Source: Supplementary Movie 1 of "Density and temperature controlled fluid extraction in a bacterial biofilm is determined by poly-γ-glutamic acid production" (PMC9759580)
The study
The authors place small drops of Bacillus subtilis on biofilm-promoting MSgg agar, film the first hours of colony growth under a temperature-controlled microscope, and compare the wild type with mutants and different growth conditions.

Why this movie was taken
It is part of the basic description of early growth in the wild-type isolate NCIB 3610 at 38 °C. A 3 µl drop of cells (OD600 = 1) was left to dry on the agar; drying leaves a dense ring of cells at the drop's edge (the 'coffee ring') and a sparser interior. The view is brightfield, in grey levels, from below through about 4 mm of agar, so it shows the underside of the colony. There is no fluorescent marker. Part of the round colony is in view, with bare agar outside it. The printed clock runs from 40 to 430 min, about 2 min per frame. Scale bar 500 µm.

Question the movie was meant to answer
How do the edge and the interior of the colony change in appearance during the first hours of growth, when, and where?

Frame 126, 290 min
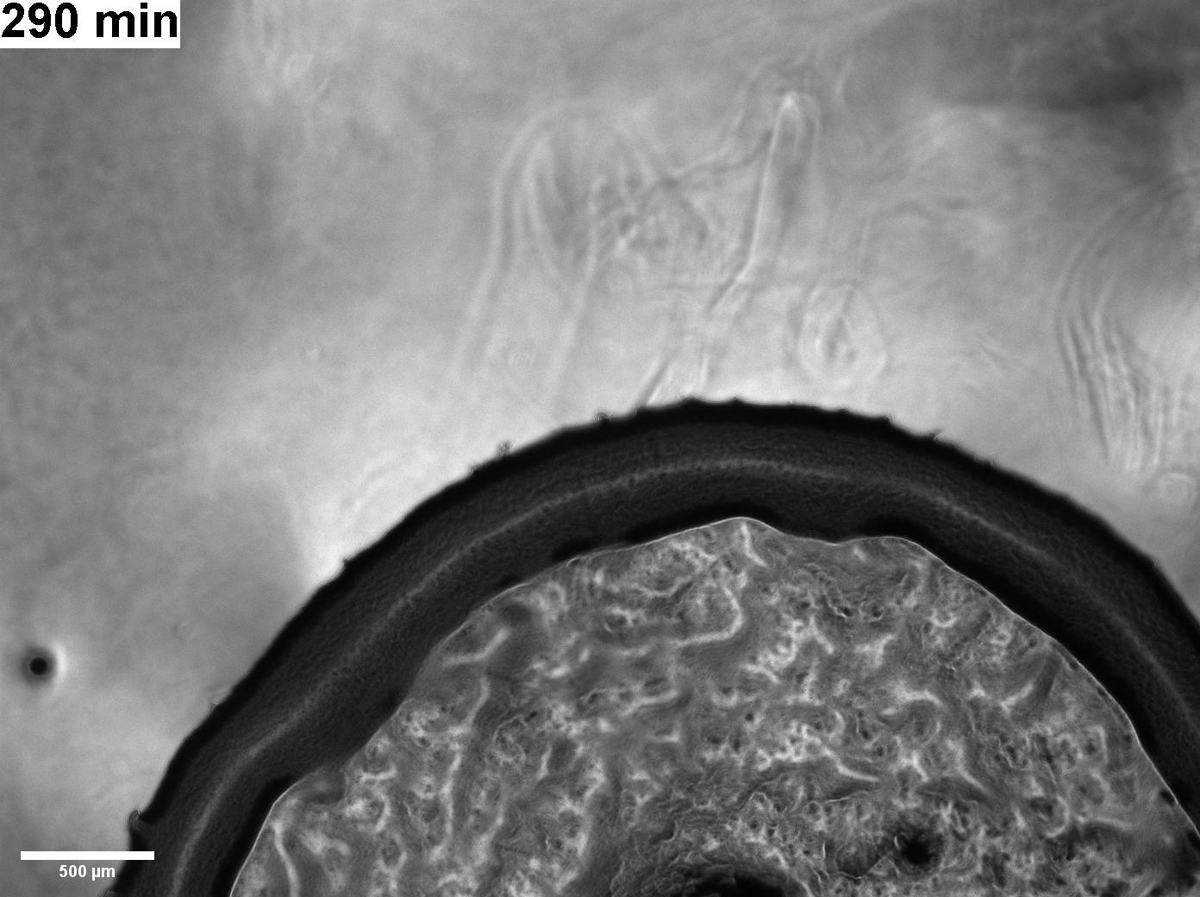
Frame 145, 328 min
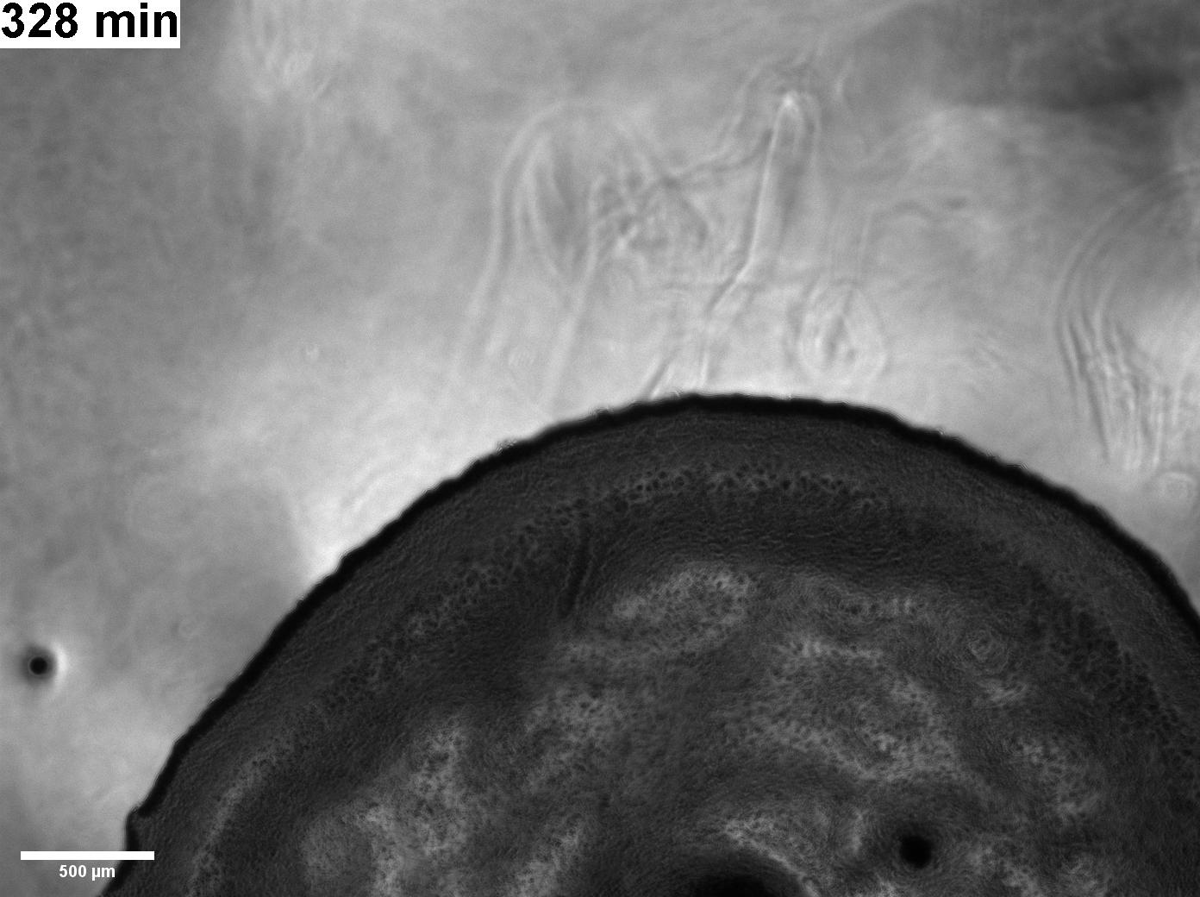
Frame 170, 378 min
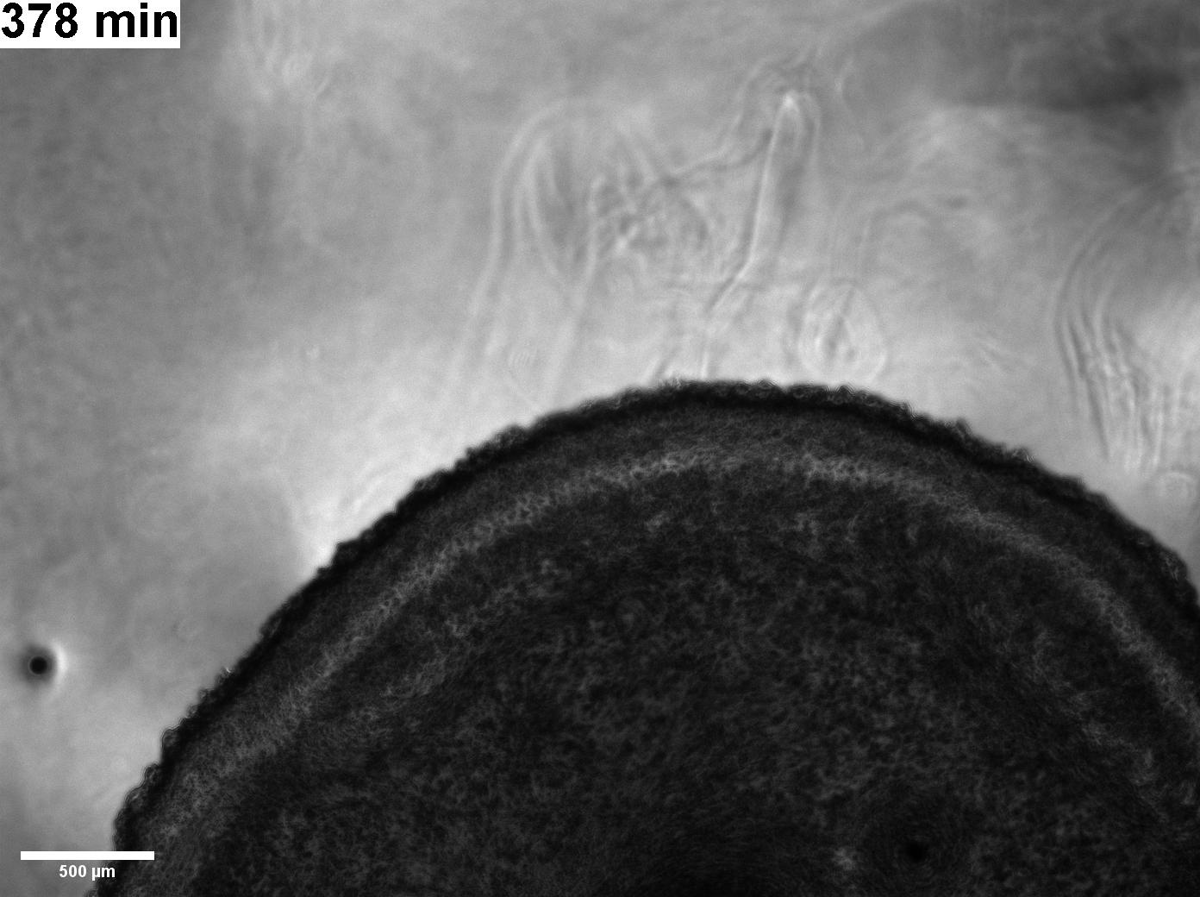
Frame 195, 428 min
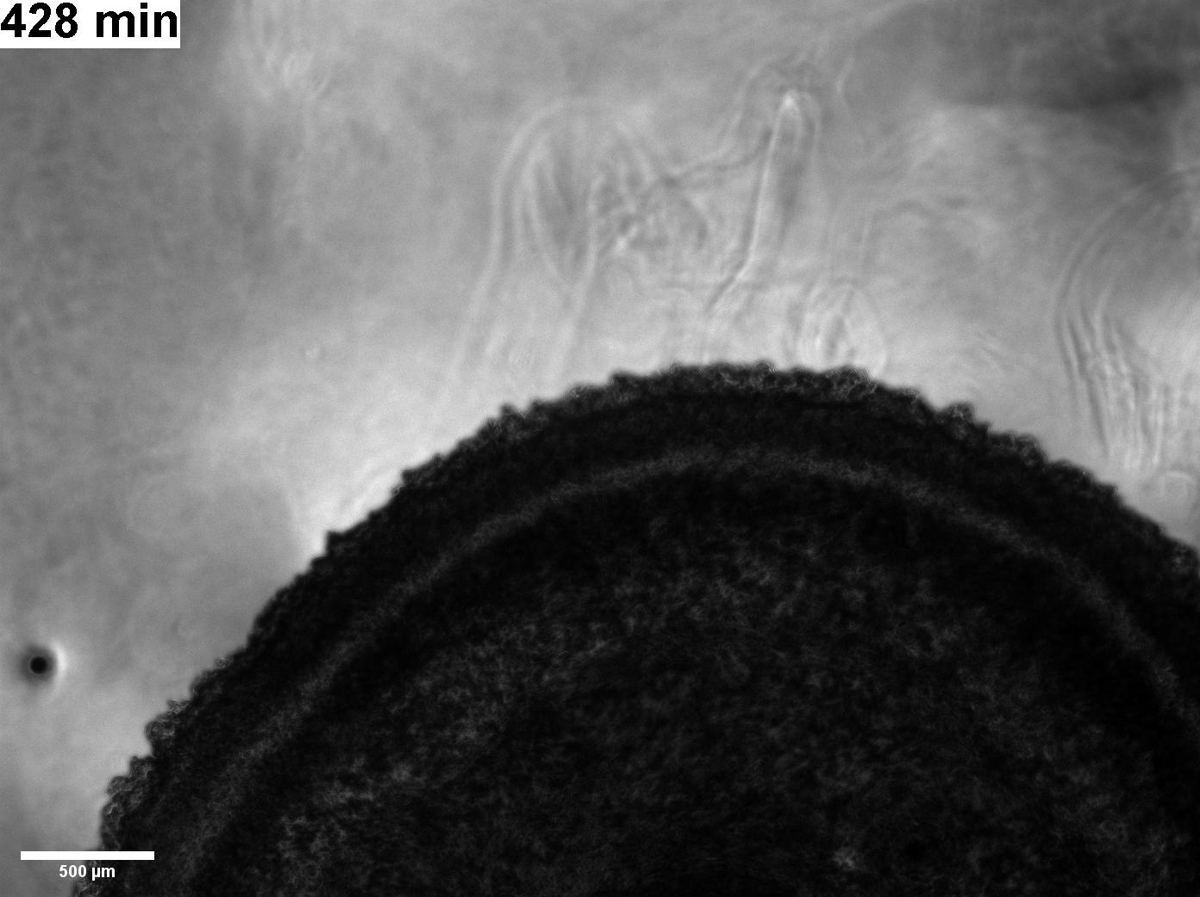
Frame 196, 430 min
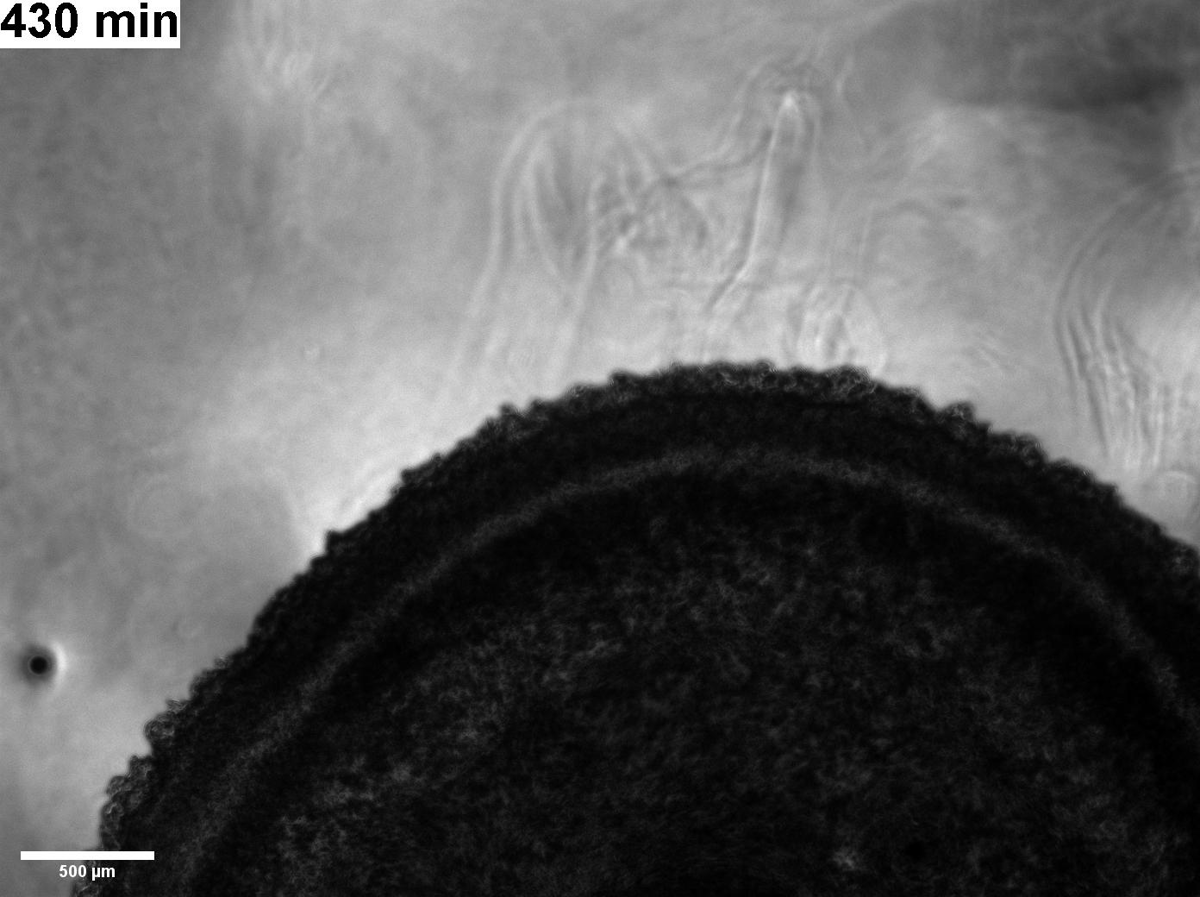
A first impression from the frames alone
The late inward-moving texture front passes through film that never joined the visibly wet rim and already looked still. Seen in frames: the speckled belt reaches well inside the position where the inner margin disappeared at about 306-322 min. The notes record rapid grain replacement only in the rim, with the interior steady between frames. Established from the study's labelled version: the belt is read as a motility arrest front. Tension: cells beyond the old margin must have become motile unnoticed for the front to be arrest there, or the front is something else in that region, such as matrix production, clumping, surface drying or a thickness change. Inference: losing the margin may have let swimmers spread over the interior, so fluid was not simply stopped by interior growth.

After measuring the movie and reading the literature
Late inward front crosses film already mostly still
In one filmed bacterial colony, the late inward front that the authors' annotated movie labels as swimming coming to a stop runs on into interior film that showed almost none of the churning seen in the wet rim.

The tests that would settle this, real-time imaging of interior cells at 360-420 min and a wild-type replicate, could not be run. What follows rests on one wild-type colony and one bslA colony.

At about three hours the colony's dense edge turns wet and dark. The wet rim widens inward at 2.5 um/min until its margin fades about 390-560 um from the starting edge near 320 min. Inside the rim the grain is replaced between frames two minutes apart, as expected for collective swimming; the interior hardly changes. Does the later speckled belt mark the stopping of that motion?

I separated change complete within one frame interval (churning) from change that builds slowly. In 9 of 9 sectors the rim churns (0.107-0.25), while film 550-900 um deep stays at or below 0.012 up to 358 min and 0.024 up to 400 min. The belt reaches about 490 um at 384 min and about 690 um at 424 min, so its last 100-300 um lie in film that never joined the rim. Free peak timing agrees in 7 of 9 sectors at 600 um; at 700 um the record ends too soon to be sure. Drift is negligible.

Two results narrow the claim. At 200-300 um the belt and the end of churning coincide within minutes, so in the rim the belt may be true arrest. And a weak residual of a few per cent remains in the interior after 360 min; part behaves like camera noise, but sparse swimming cannot be excluded.

The authors' annotated copy labels the whole inward sweep 'Motility Arrest Front', crossing the region they had just shaded as opposing the fluid. Their text has arrest running mainly outward from inside the annulus, and Fig. 1d puts the end of motility at 330 min. I found no discussion of this mismatch.

In bslA the rim stops by 340 min and a slow front travels from 500 um (390 min) to 1000 um (450 min) through nearly still film; deeper, the change is simultaneous and preceded by weak fast change, which counts against a single front. In epsA-O, where fluid covers the colony, churning is 0.8-0.95 and collapses inward: real arrest is plain to this measure. The slower change trailing it is not cleanly separate.

I conclude that beyond the old margin the front is more likely restructuring than arrest of rim-like motion. What is restructured, and why, is untested. The reader's idea that swimmers spread over the interior is not supported.

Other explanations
1. Arrest of sparse or thin-layer swimming too weak to see here (35%). For: interior residual 0.01-0.05 after 360 min in wild type, 0.02-0.055 in deep bslA; the 2-min/10-min change ratio is high ahead of the front and falls at it (wild type about 0.5, uncorrected; bslA 0.2-0.3 to 0.1-0.15, corrected). Against: in wild type the residual falls about threefold with coarser smoothing while the rim falls less than twofold, as expected if much of it is camera noise, and similar values (0.016-0.053) occur behind the belt in the dark rim.
2. Ordinary arrest through rim-like motile film beyond the margin (3%): needs decorrelation ahead, absent in 9 of 9 sectors although found in rim and epsA-O.
3. Artefact of focus, drift, display scaling or falling light (5%): drift small; belt seen in all sectors and in a second movie.
4. Swimmers released over the interior when the margin vanished (the reader's inference; 5%): interior change at 300-345 min is slow, fast fraction at most 0.018. Not supported, except as the sparse case in rival 1.

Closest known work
Nearest: PMC9759580 (opened; source), same movie and same front, named motility arrest. What is left as new: a measurement that the film beyond the old margin was not visibly churning when the front crossed it.
PMC9486643 (passages opened): NCIB 3610 and bslA biofilm-agar interface shows motile pockets near the edge and sectors moving slowly outward then reversing inward; no late texture front following a wet rim in the passages read.
PMC9200279 (passages opened): swarm-to-biofilm change by stationary aggregates trapping swimmers; no inward front through still film.
PMC7963483 (abstract in search only): kanamycin-triggered swarm-to-biofilm change; different trigger.
Three searches were made, so absence from print is not firmly shown.

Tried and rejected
Plain 2-min correlation alone, confounded by falling contrast. Change ratio without noise correction, dominated by noise in dark film. Unconstrained correlation minimum for belt tracking, which jumped to fixed bands after 400 min. Inward creep as mechanism, not clear in bslA. My first claim that the belt sets out only after the rim is quiet: withdrawn, since the two overlap at 200-300 um and the tracker was started at 364 min. My first claim of two cleanly separate fronts in epsA-O: narrowed. sinR too dark. First bslA run failed, redone.

